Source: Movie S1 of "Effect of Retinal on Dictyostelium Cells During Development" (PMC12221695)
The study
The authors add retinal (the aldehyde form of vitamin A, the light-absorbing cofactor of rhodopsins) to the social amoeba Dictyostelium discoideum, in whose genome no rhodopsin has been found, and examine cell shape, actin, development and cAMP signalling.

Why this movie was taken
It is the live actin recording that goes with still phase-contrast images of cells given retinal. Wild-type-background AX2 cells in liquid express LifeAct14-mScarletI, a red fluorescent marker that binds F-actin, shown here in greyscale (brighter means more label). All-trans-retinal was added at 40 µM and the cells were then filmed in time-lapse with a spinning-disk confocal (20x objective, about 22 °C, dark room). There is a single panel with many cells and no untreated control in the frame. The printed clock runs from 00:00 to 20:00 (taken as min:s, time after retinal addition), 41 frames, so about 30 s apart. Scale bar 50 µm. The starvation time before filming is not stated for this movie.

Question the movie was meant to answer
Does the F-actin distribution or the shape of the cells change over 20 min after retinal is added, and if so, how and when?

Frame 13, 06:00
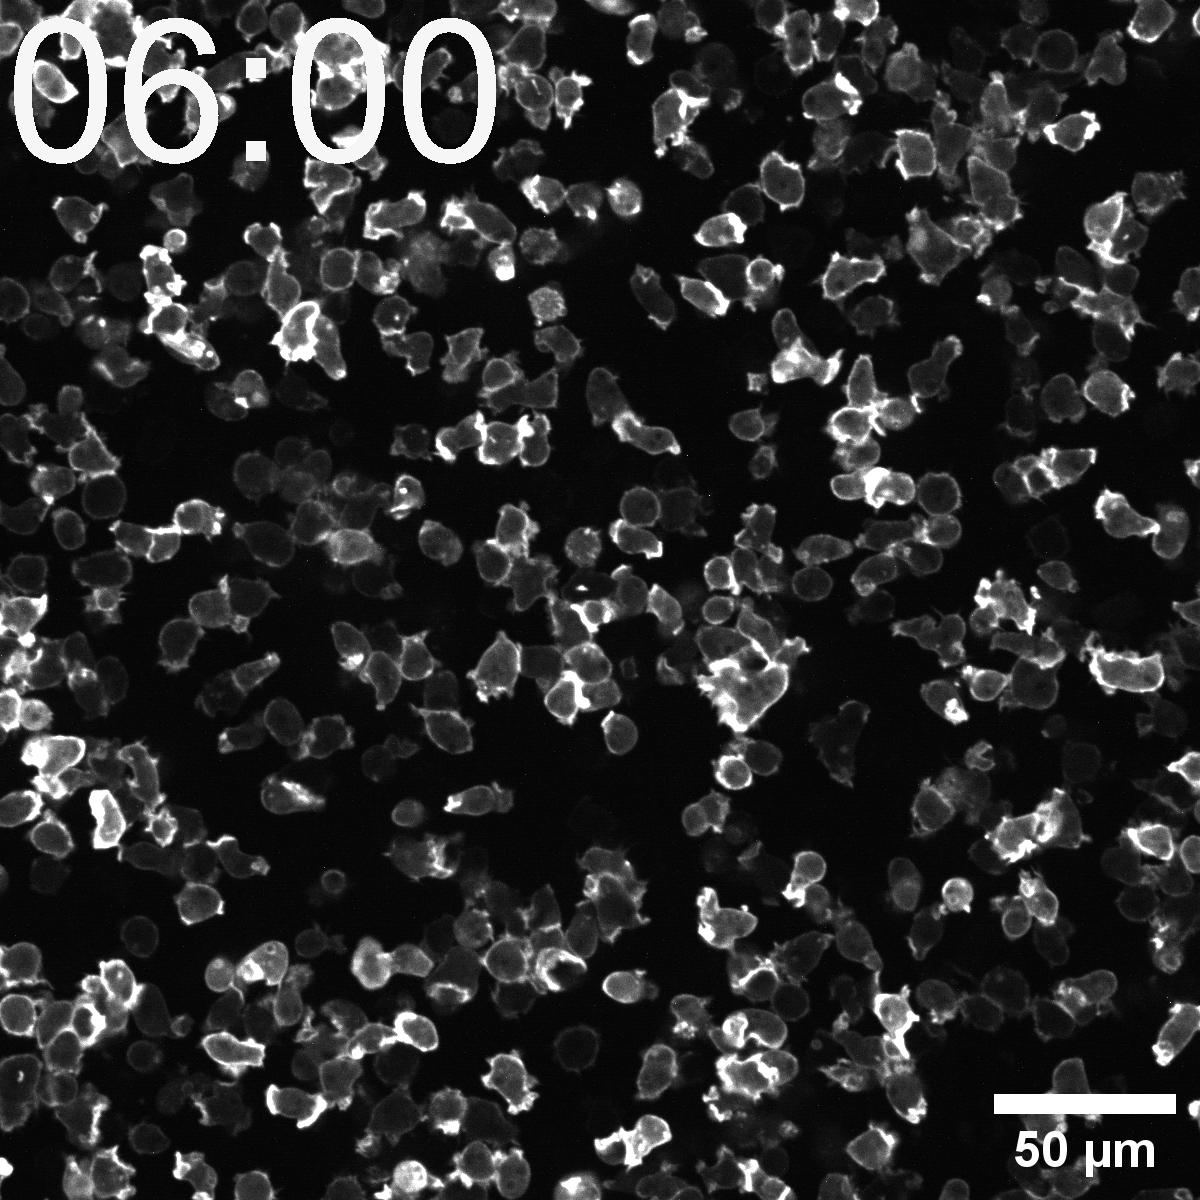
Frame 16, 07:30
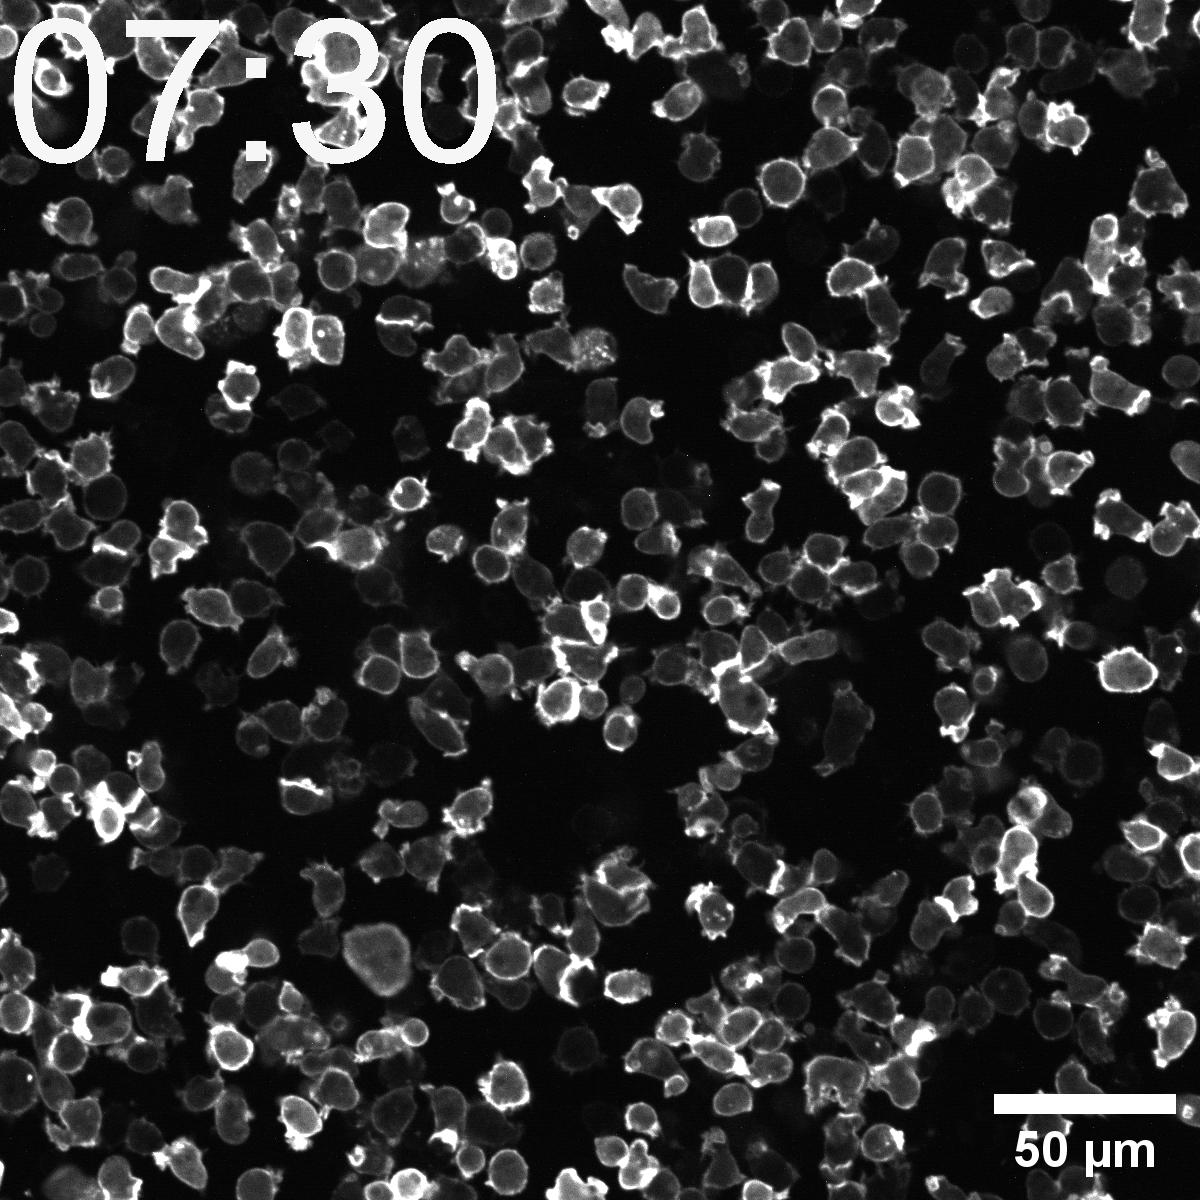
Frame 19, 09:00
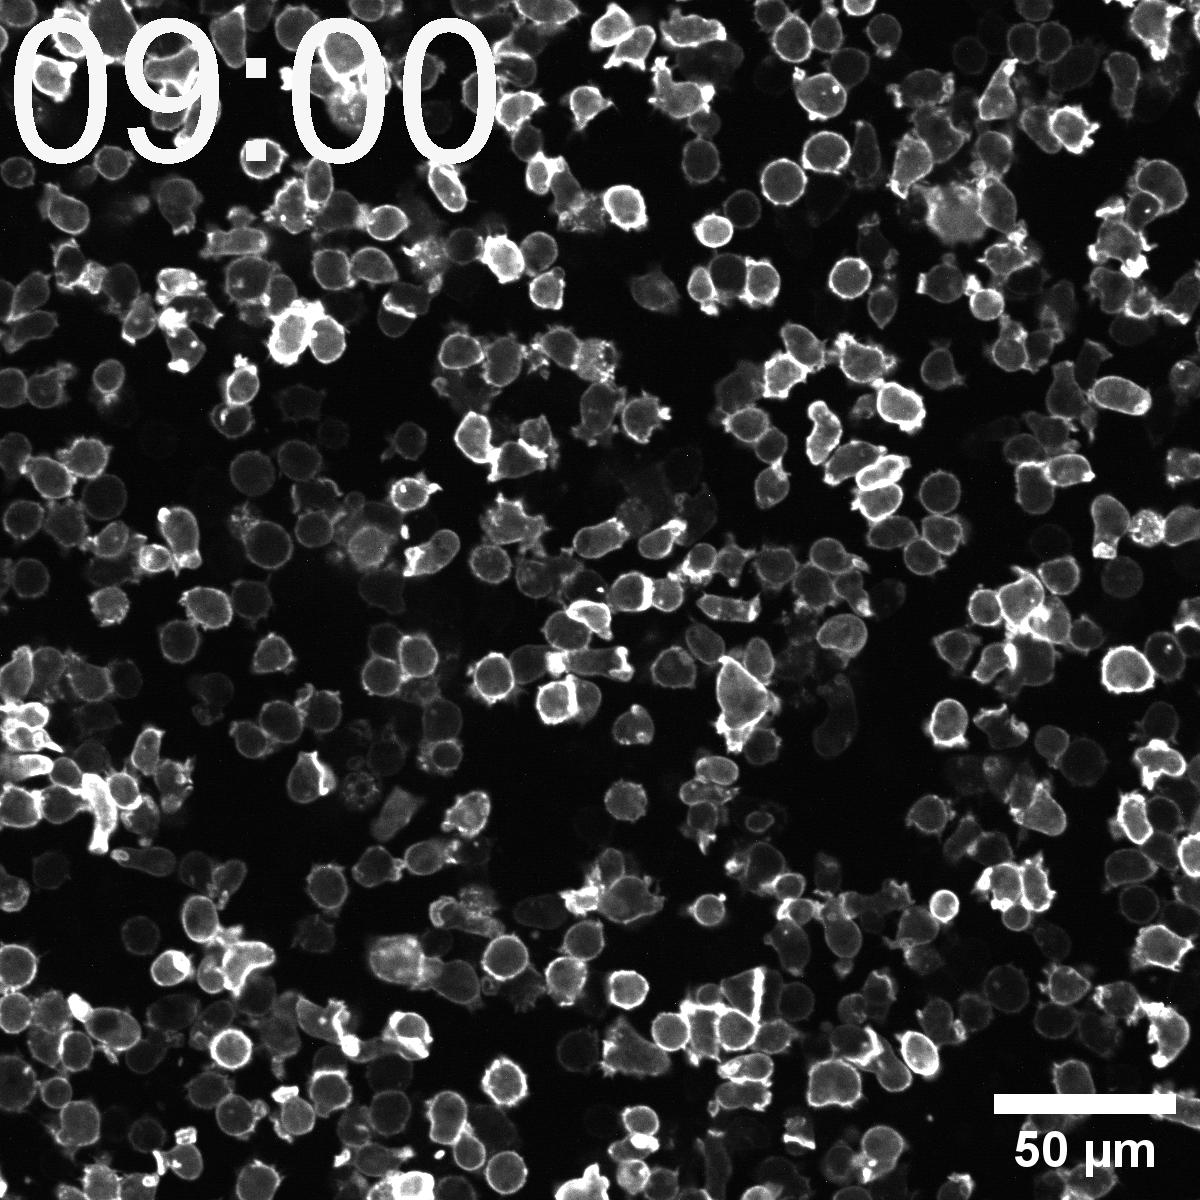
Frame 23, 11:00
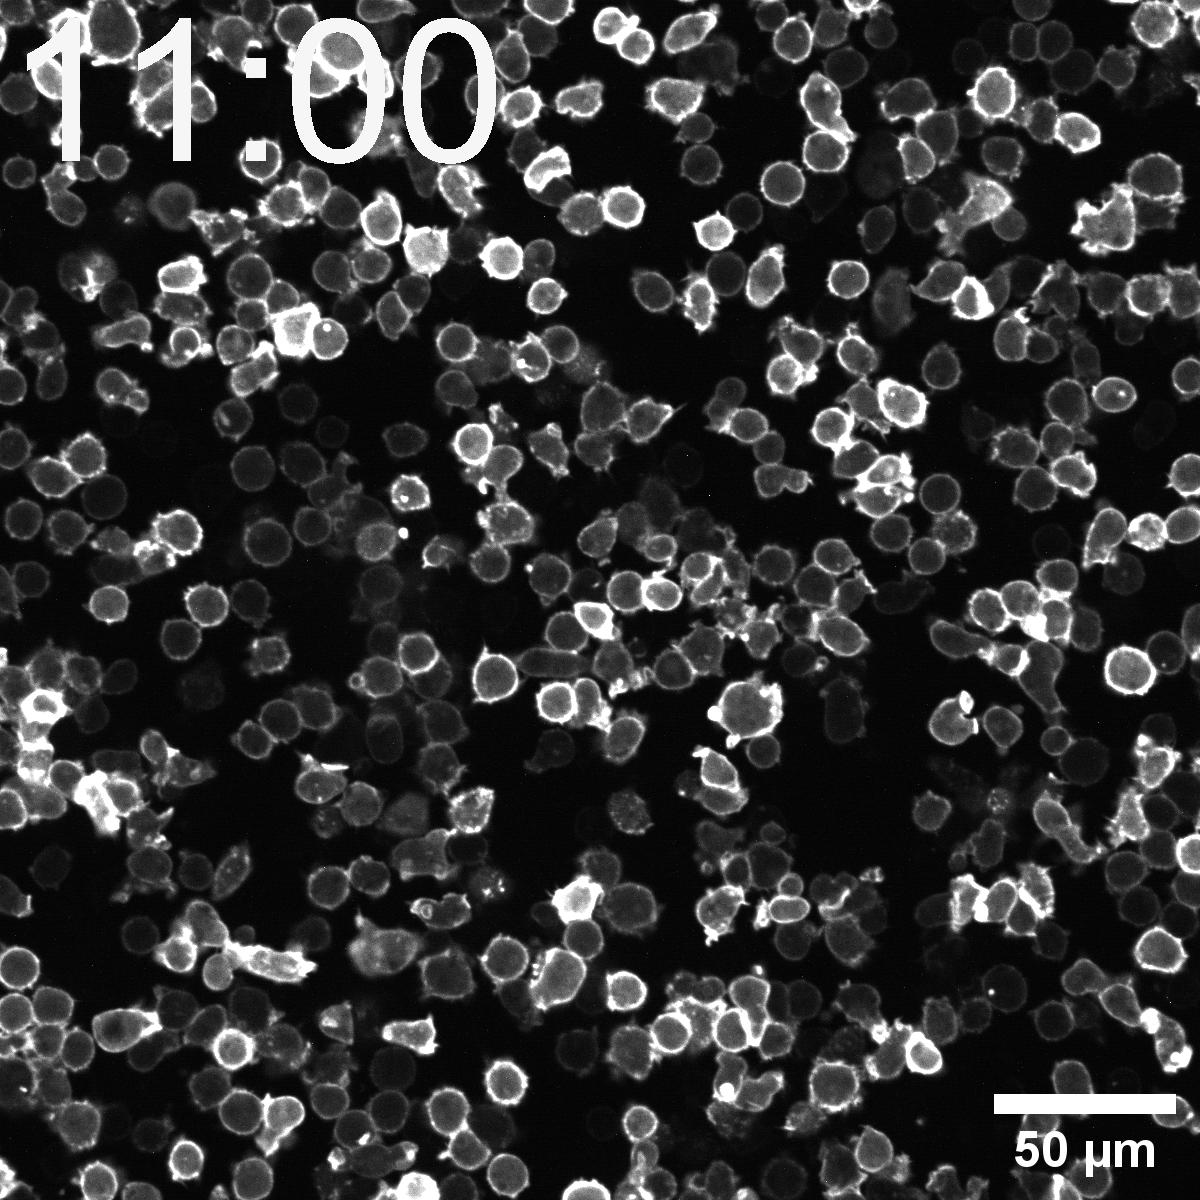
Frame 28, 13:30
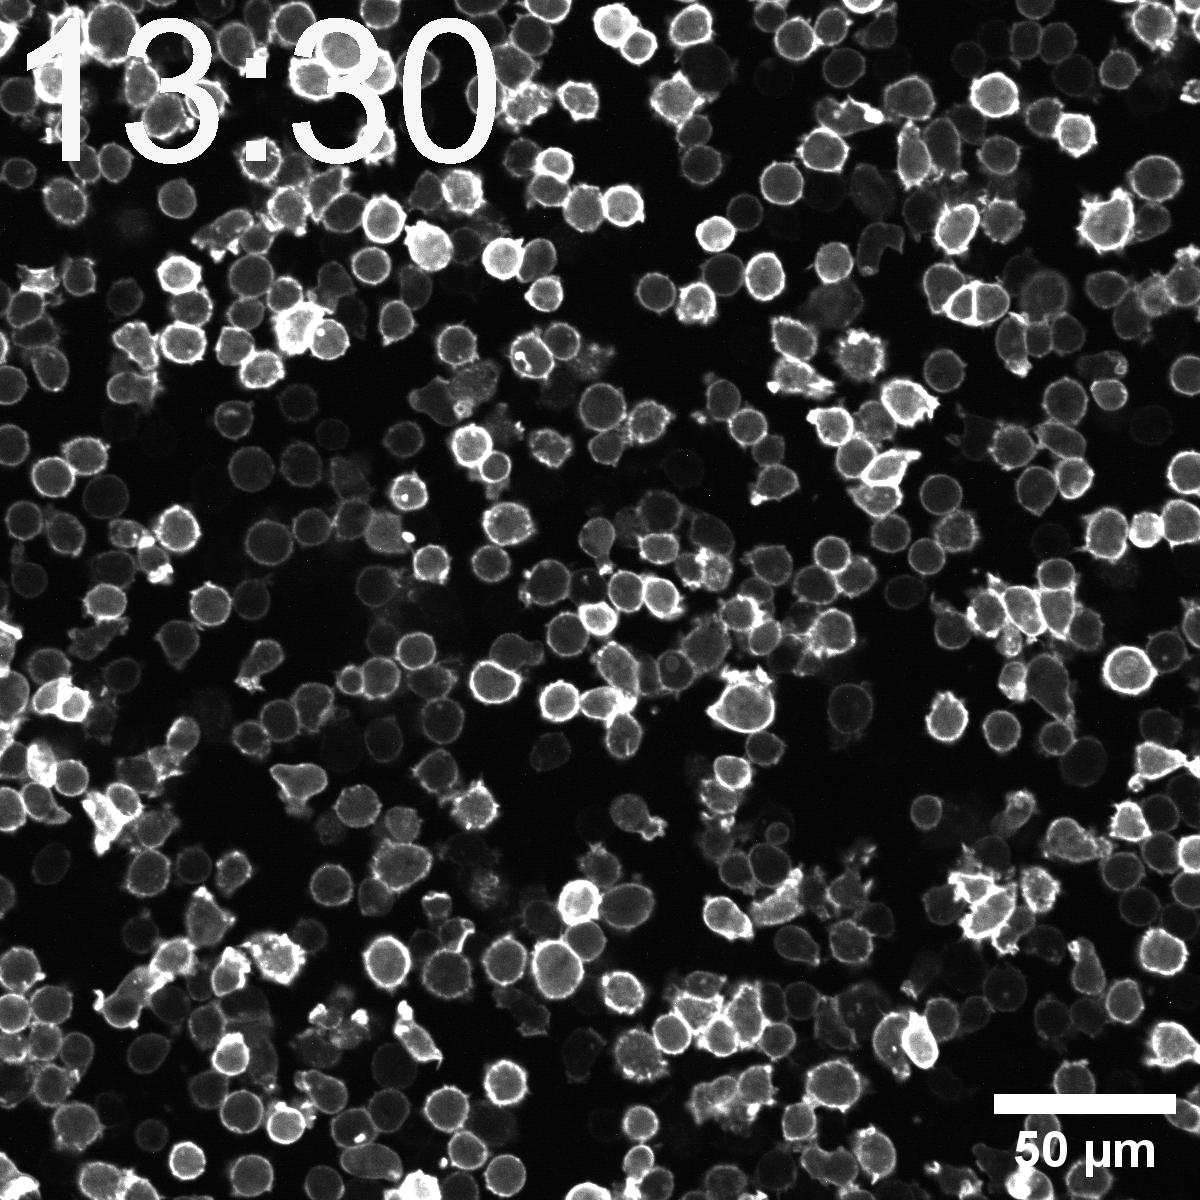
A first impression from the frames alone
F-actin assembly and crawling come apart: late cells build tufts, caps and concave arcs but stay almost in place. Seen: crawling slows across the field after about 06:00, rounding follows, and from about 16:00 many cells form jagged or concave F-actin edges again. Their typical shift stays near a quarter of the early value (measured in the notes). Known: a motile amoeba needs sustained polarity and traction as well as actin polymerisation. Inference: the slow phase may act on adhesion, front persistence or membrane supply rather than on actin assembly. The return of shape change without the return of movement would then mean that two processes recover at different rates. With no control, retinal itself cannot be named as the cause.

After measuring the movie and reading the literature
Actin tufts return while rounded amoebae barely crawl
In one movie without a control, amoebae given retinal slow to about a quarter of their early movement and round up, and of 26 followed cells next to which bright actin protrusions reappeared, 20 still moved less than the typical early cell when filming stopped.

Amoebae crawl by building actin at the front and bringing the body after it. AX2 cells with an F-actin marker were filmed for 20 min in 40 µM retinal. The first reader said that crawling fades, cells round, and late cells rebuild actin but hardly move.

What could not be tested comes first. There is one movie, no control, no view of the contact area, and the film ends before crawling recovers. Retinal as cause, adhesion, polarity and membrane supply are all untested here.

The observation holds. Median net body shift over 2 min fell from about 3.2 µm to 0.87 µm and ended at 1.11 µm, 27% and 34% of early. Cells were roundest near frame 29. Cells with bright tufts went from 58% to 36% and back to 56%, and late tufts turn over.

Do protrusion and movement come apart? At equal total tuft area, late cells moved 1.22 µm against 2.25 µm during the decline; with tracks resampled the difference was 1.06 [0.54-1.60] µm. Of 121 cells followed from frame 28 to 41, 26 went from bare to tufted. Twenty of the 26 moved less than the early tufted median, and 12 of 14 strict onsets were no faster 2-4 min later.

Several results go against it. The gap is clear in two of four quadrants only. A tuft measure confined to the cell body shows almost none. About half of 16 inspected cells may carry a neighbour's tuft, and 9 of 14 onsets were speeding up. Cells tufted throughout were as slow as newly tufted ones, so fresh regrowth is not special. Tufts on round bodies lifted off the substrate, or one process recovering in small steps, would explain much. 'Two processes with different recovery rates' stays a possibility (about 0.2).

The source paper reports rounding, loss of motility and recovery by 5 h; untreated cells do not round. Its actin figure stops at 15 min, so the return of tufts at 16-20 min is undescribed. The nearest known cases are cycloheximide-rounded cells that still polymerise actin and actin waves in recovery from latrunculin. Mutants with weak adhesion glide faster, which argues against simple adhesion loss.

This is a modest new case of a known kind. A 60-min film with a solvent arm and contact imaging would decide it.

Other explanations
1. Geometry: tufts on spherical cells sit off the substrate and cannot pull. For: round profiles, single 20x plane; explains slow cells that stayed tufted. Against: nothing measured. About 0.35; overlaps the best reading.
2. Mixed population and misassigned tufts. For: tufted and round cells coexist; only about half of 16 inspected cells had a clear own tuft. Against: isolated own-mask cells are also slow late. About 0.25.
3. Tuft measure: threshold, saturation rising 0.26% to 2.0%. For: one index removes the loop. Against: three thresholds agree. About 0.2.
4. Incomplete recovery of one process: small, local protrusions return first and movement follows in proportion. For: no loop in the local index; 9 of 14 onsets rise. Against: loop in total tuft area. About 0.3; overlaps.
5. Solvent or light stress. For: no control here; vehicle treatment of the untreated cells is not stated. Against: phase-contrast retinal cells round by 15 min and untreated ones do not; retinyl acetate and retinoic acid do not round cells. About 0.1 for the rounding, untested for 16-20 min.

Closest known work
Nearest: PMC1368985 (passages read): cycloheximide makes Dictyostelium round up and stop while actin polymerisation can still be localised. Same: actin assembly without movement. Differs: drug, cAMP-evoked, no recovery sequence. 
PMC3199247 (passages read): after latrunculin removal, rounded immobile cells start actin waves within about 15 min, a transient stage of recovery. Same: actin patterns reappear during recovery. Differs: washout, ventral waves. 
PMC12221695 (source, read): rounding, stop and recovery by 5 h. 
PMC3212573 (passages read): detached cells still make pseudopods and swim at about 3 µm/min; adhesion-defective mutants glide faster, against simple adhesion loss. 
PMC7425996 (passages read): pseudopods where adhesion is difficult are inefficient; talA/B-null cells stay round without pseudopods. 
Left as new: only that in 40 µM retinal, without washout, tufts begin to return by 16-20 min while movement stays near a third of early. Searches found no other paper on retinal and Dictyostelium motility.

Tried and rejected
Threshold-watershed segmentation: merged cells, not used. LoG tracker: jumped onto tufts, overstated late movement, replaced. Shape-change-matched comparison: same direction but inherits that tracker. Quiet/active transitions: 47% of quiet cells became active, 36% of active became quiet, partly regression to the mean. Body-local tuft index: went against the loop, kept as counter-evidence. Script crash, corrected in a check. No spliced frames in frame differences; mean intensity rises, so no evident bleaching.

